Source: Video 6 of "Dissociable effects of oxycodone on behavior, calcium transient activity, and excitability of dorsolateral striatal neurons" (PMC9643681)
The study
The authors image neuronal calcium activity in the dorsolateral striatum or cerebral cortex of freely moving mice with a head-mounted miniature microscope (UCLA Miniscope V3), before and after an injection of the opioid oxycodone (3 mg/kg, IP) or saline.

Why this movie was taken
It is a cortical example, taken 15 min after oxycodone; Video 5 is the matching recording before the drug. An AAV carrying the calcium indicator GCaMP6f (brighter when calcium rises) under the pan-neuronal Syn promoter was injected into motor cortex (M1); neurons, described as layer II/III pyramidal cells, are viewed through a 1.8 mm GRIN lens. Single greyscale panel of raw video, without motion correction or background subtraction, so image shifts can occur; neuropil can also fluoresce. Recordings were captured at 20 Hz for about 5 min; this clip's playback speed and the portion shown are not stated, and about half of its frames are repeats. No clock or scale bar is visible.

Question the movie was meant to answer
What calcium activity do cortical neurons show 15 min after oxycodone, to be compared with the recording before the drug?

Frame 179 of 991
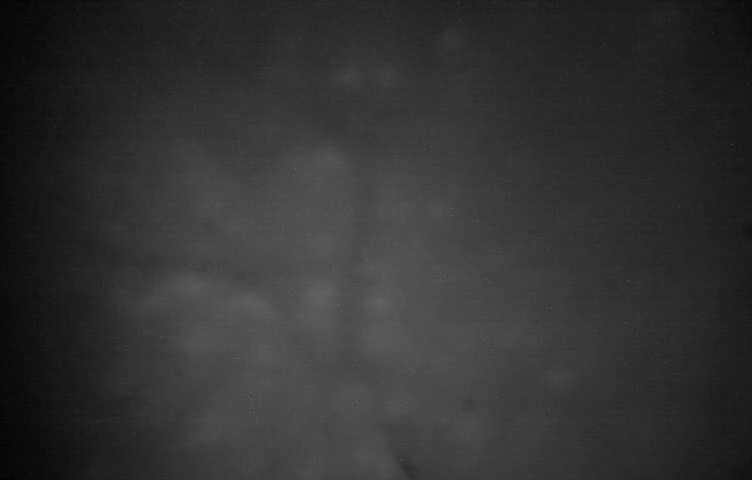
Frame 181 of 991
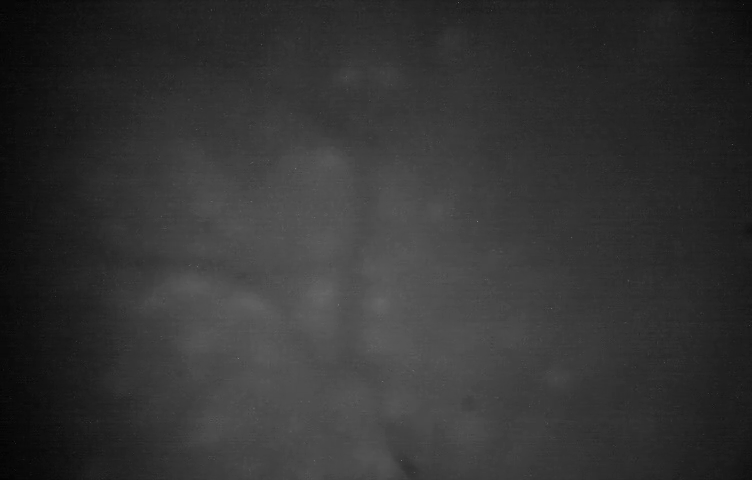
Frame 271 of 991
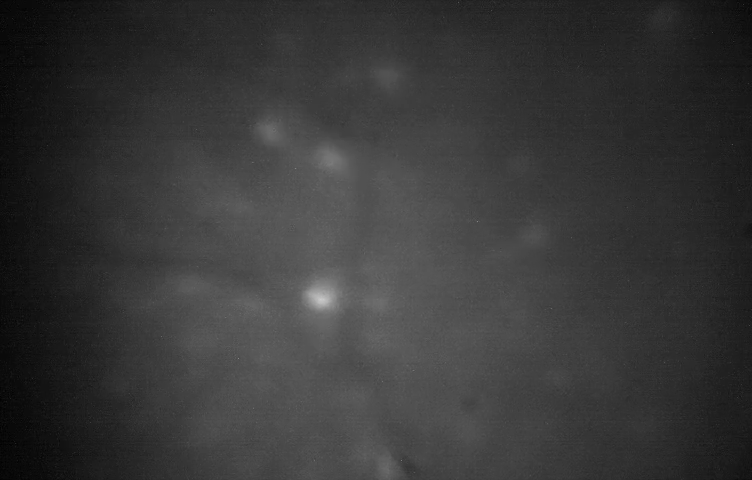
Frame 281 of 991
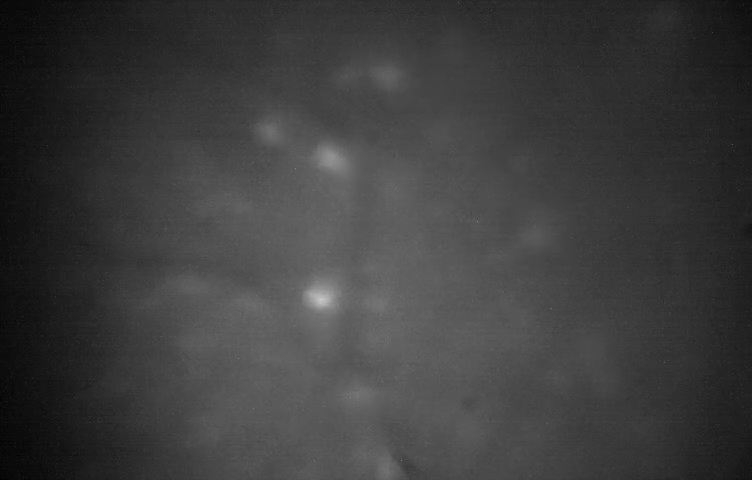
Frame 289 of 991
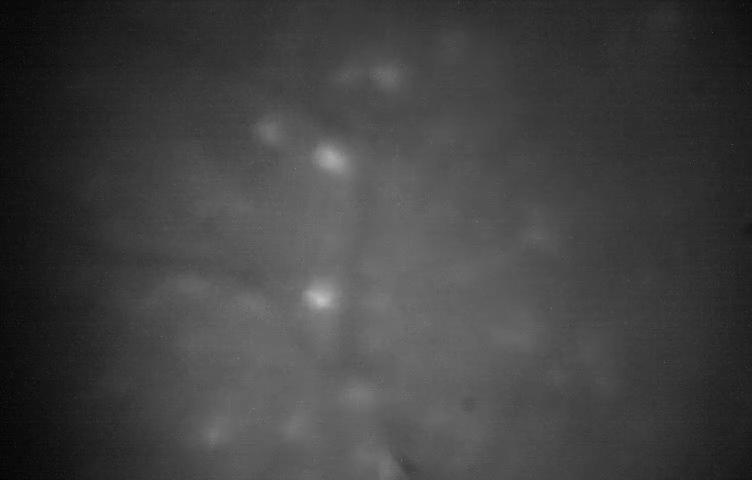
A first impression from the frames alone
Two population-wide near-silences separate broad calcium bouts after oxycodone. Frames 179 and 677 show almost no lit somata. Frames 365-407 and 849-901 show many, including cells that were lit before the first lull. The earlier comparison in the summary found no such pauses in the pre-drug clip, with whole-field variation of 2% there against 10% here and mean pairwise correlation of 0.00 against 0.19. Inference: shared drive may be more strongly gated after the drug, through arousal, alternation between movement and immobility, or inhibition. Time, movement, neuropil contamination and different clip sampling remain open, because this is one clip per condition.

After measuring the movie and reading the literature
Motor cortex goes quiet twice after oxycodone
In the one motor-cortex clip filmed after oxycodone, most visible neurons fell nearly silent twice and then lit up again, partly the same cells each time; a repeating run-and-stop routine may explain this, but no behaviour was recorded with the clip to test it.

The cause could not be tested: no behaviour is synchronised to this clip, and no second oxycodone or saline cortical clip is supplied. The nearest published test, equal transient rates during movement and non-movement after the drug (Supp. Fig. 3B), goes against a simple movement explanation.

What is seen is solid. In one clip, 15 min after oxycodone, 67 cortical soma signals alternate between broad activity and two near-silences. Just over half of the cells are active at the peaks, 1.5% at the deepest trough, and fewer than a tenth in 22.6% of frames, against at most 0.8% when traces are shifted independently. Artefact is unlikely: the image barely moves, vessel contrast persists, cells relight, and soma signal falls to 23% while the glow falls about a fifth.

The matched pre-drug clip is nearly uncorrelated (0.010 against 0.131) and rarely quiet (0.6% of frames). The contrast depends on threshold: at a stricter one, 16.5% of pre-drug frames and 31.7% of post-drug frames are quiet. With one clip each, this is not evidence of a drug effect.

The bouts resemble each other. Of 67 ROIs, 54 are active in both main bouts, and similarity about 500 frames apart survives removal of the common rise and fall (p=0.01). Onset order is partly preserved, but not significantly once the earliest cells are dropped, so this is not a fixed sequence.

The best guess is that the lulls are one phase of a drug-induced run/stop routine. The paper's Fig. 5B shows regular stops, median interval 16.8 s. The movie's cycle is 16.7 s at 30 fps or 25 s at 20 fps, but playback speed is uncertain: event counts imply a clip of about 51 s from the post-drug movie and 105 s from the pre-drug one (a check against Fig. 5D). One of four digitised example cells is locked to stops (14 of 16 peaks); three are not. That figure may be another session, and whether silence means running or stopping is unknown.

Quiet in M1 during rest is already known without drugs (PMC5383702). Slow population cycles are known in entorhinal cortex (PMC10781645). What is left as new is a single-cell case after an opioid, in one mouse. The authors' webcam recordings, the remaining minutes and the saline cortical session would decide it.

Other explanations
1. Internal slow rhythm or drug-driven gating (arousal, inhibition) not tied to movement: about 25%. For: Supp. Fig. 3B. Against: two lulls cannot show a rhythm, and the plotted behaviour may share the timescale. Untested.
2. Ordinary variation caught by one clip per condition, with no drug link: about 17%. For: short samples; the pre-drug clip has 16.5% quiet frames at a 40% criterion; pre-injection mice were mostly immobile (79%). Against: post-drug lulls greatly exceed the shift null. The null breaks the shared timing within a clip; it does not test drug against no drug.
3. Artefact (illumination, focus, motion, bleaching, neuropil): about 3%. Against: shifts at most 0.6 half-resolution pixels; vessel depth about 0.11-0.18 throughout; cells relight; soma signal falls to 23% while glow falls about 20%. Haemodynamic or illumination change in the glow, and some scattered light shared between ROIs, are not excluded.

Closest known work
Nearest: PMC5383702 (opened, passages), fibre recordings of mouse M1 layer 5: population calcium transients 0.32 Hz moving, 0.08 Hz resting. Same: behaviour-linked quiet in M1 of freely moving mice. Left as new: single-cell view, two deep lulls after an opioid, partial reuse of the same cells.
PMC10781645 (opened, passages): minute-scale sequences in entorhinal cortex, not seen in visual cortex, where slow synchrony may reflect running speed. Same: slow population cycles. Differs: region, many cycles, no drug.
PMC7713412 (search only): brain blood flow across running episodes in rats; relevant to the glow.
PMC13622156 (search only): morphine and cortical/thalamic field-potential synchrony; not cellular imaging.
Opioid plus cortical-imaging searches returned no direct match except the source paper; searches cover titles and abstracts only.

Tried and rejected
Bleaching, focus, motion or illumination as the main cause. A fixed firing sequence: order is not significant without the earliest cells. Stop-locking as a general feature of the plotted cells: 1 of 4 digitised. A clip spanning the full 5 min is unlikely (about 0.009 events/s per cell), but the exact speed is unresolved because pre- and post-drug counts imply about 105 and 51 s. My counts also give fewer events per cell after the drug (2.8) than before (4.6), opposite to the paper's increase; the ROIs and peak rule differ and overlapping transients merge, so I do not dispute the paper's result. A dark-spot focus check was uninformative (values unstable). The 11 of 67 ROIs that brighten in lulls were not pursued. Frame-difference spikes near 250, 500 and 750 look like codec keyframes.

